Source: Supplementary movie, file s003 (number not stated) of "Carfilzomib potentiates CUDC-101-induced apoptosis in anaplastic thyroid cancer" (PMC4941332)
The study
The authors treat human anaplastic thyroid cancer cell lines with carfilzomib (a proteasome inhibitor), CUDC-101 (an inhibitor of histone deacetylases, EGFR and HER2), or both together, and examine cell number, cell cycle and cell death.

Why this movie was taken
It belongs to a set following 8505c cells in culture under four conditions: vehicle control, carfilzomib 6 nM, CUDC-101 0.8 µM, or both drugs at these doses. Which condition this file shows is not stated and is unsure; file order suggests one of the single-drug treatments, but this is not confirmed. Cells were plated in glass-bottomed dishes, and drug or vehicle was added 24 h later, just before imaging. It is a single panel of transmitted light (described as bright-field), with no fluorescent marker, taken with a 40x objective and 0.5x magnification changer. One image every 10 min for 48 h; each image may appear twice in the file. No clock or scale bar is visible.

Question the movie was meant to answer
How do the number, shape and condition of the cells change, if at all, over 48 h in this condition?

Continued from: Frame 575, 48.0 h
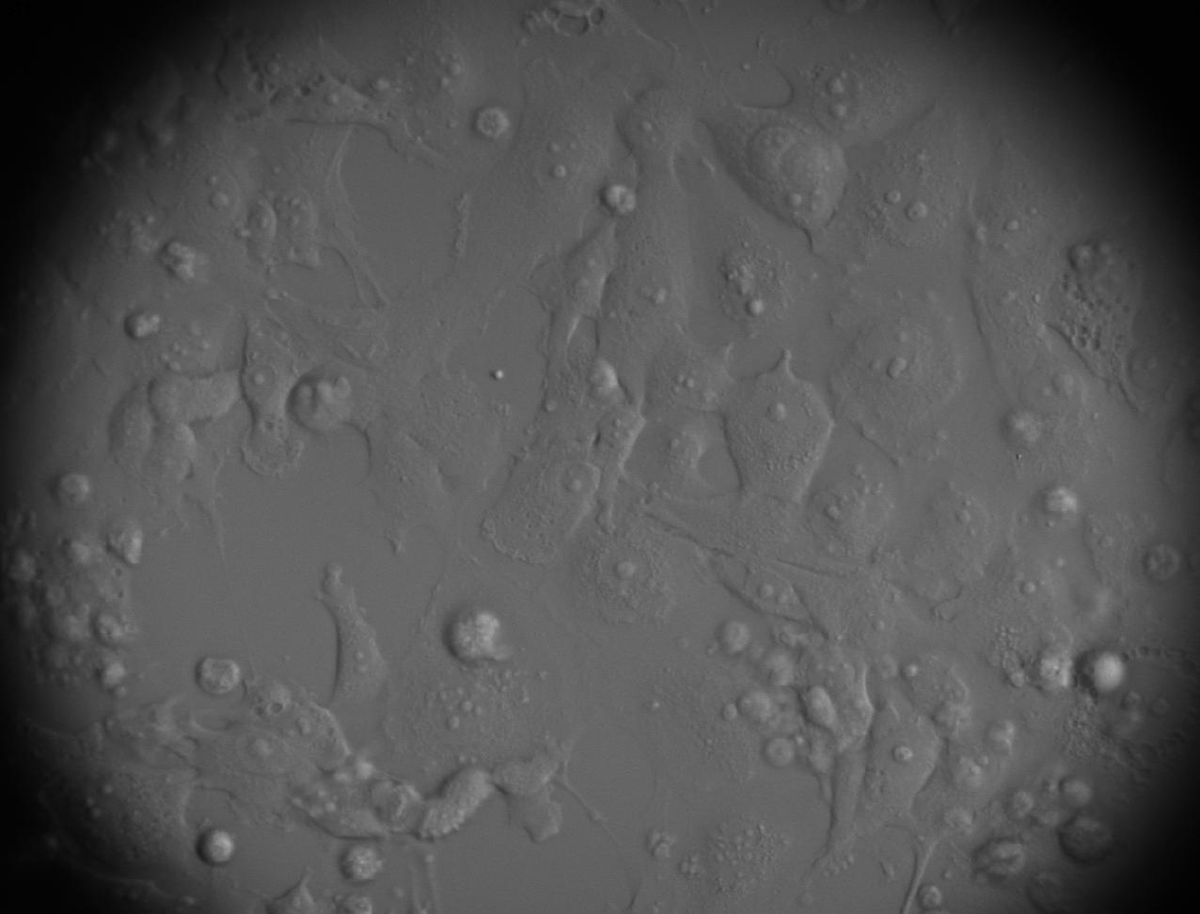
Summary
8505c cells attach to the glass, crawl on lamellipodia, and round up through cortical actomyosin tension to divide. At 0 h the culture was sparse and mostly well spread. Early divisions were completed at about 2.7–3.9 h, and a blebbing cell shed round bodies at 6.2–7.5 h, probably by apoptosis, although its smooth core later moved like a surviving cell. From about 11 h, sheets loosened into spindles and star-shaped cells joined by taut tethers; cell-covered area fell from about 77% of the central field at 8.2 h to 63% at 15.2 h. Some cells still divided (9.4, 12.2, 12.5, 16.2, 16.9, 20.7 and 24.0 h), but many rounded and then respread, blebbed or persisted without a visible split. Compact bodies and fragments accumulated by 27.3 h, and a spread cell blebbed, probably dying, at 28.2 h. Later, survivors flattened into broader sheets, and further divisions occurred probably at 31.9 h and clearly at 38.4 h. At 48 h, spread cells with clear nucleoli coexisted with many loose, round bodies, so damage and loss ran alongside survival, motility and division.

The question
The movie answers partly. Shape changed clearly: spread cells (0 h) became narrow and tethered (most retracted near 15 h), and many survivors were broad and flat at 48 h. Condition became mixed: round bodies and debris were much commoner at 27.3 and 48 h, with likely deaths around 6.2–7.5 and 28.2 h. Number is unresolved. Cell-covered area rose from about 49% at 0 h to 90% at 48 h, debris included, so there was no wholesale loss of attached cells, but division, migration, spreading and drifting remnants cannot be separated. Divisions from 2.7 to 38.4 h argue against a complete mitotic block. Of the set's other files, whose conditions are also unlabelled, s001 grew into an almost unbroken sheet, s002 ended well covered, and s004 collapsed into round bodies. This movie lies between the extremes, but no effect can be assigned to a drug until the condition is known.

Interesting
1. The retraction seems reversible: coverage was lowest near 15 h, yet broad cells dominated at 48 h. Cells may have adapted their adhesion or contractility, or flat cells may have survived or moved in selectively. The shape change is clear; its cause is a guess. Track single cells with a paxillin reporter and myosin activity sensor, against vehicle.

2. Cleavage was often abnormal: a centre-right cell stretched and recoiled (9.2 h), cells formed three lobes (16.2, 27.6, 46.3 h), and the upper-right cell, round from 38.8 h and two-lobed by 43.0 h, ended as one dome. Failed or multipolar cytokinesis could explain these; blebbing or overlap could too. In other work, CUDC-101 raised the G2/M fraction in these tumour lines (PMC4496203) and another deacetylase inhibitor caused multipolar spindles (PMC5190087), but cancer lines can do this untreated. Image H2B and tubulin, then measure DNA content.

3. Blebbing often did not mean death: blebbing cells flattened by 2.2 h, and another smoothed after 19.1 h. Cortical contraction without caspase commitment could explain this. Recovery is fairly certain; mechanism is not. Combine a caspase-3/7 reporter and membrane-permeability dye with brief ROCK inhibition.

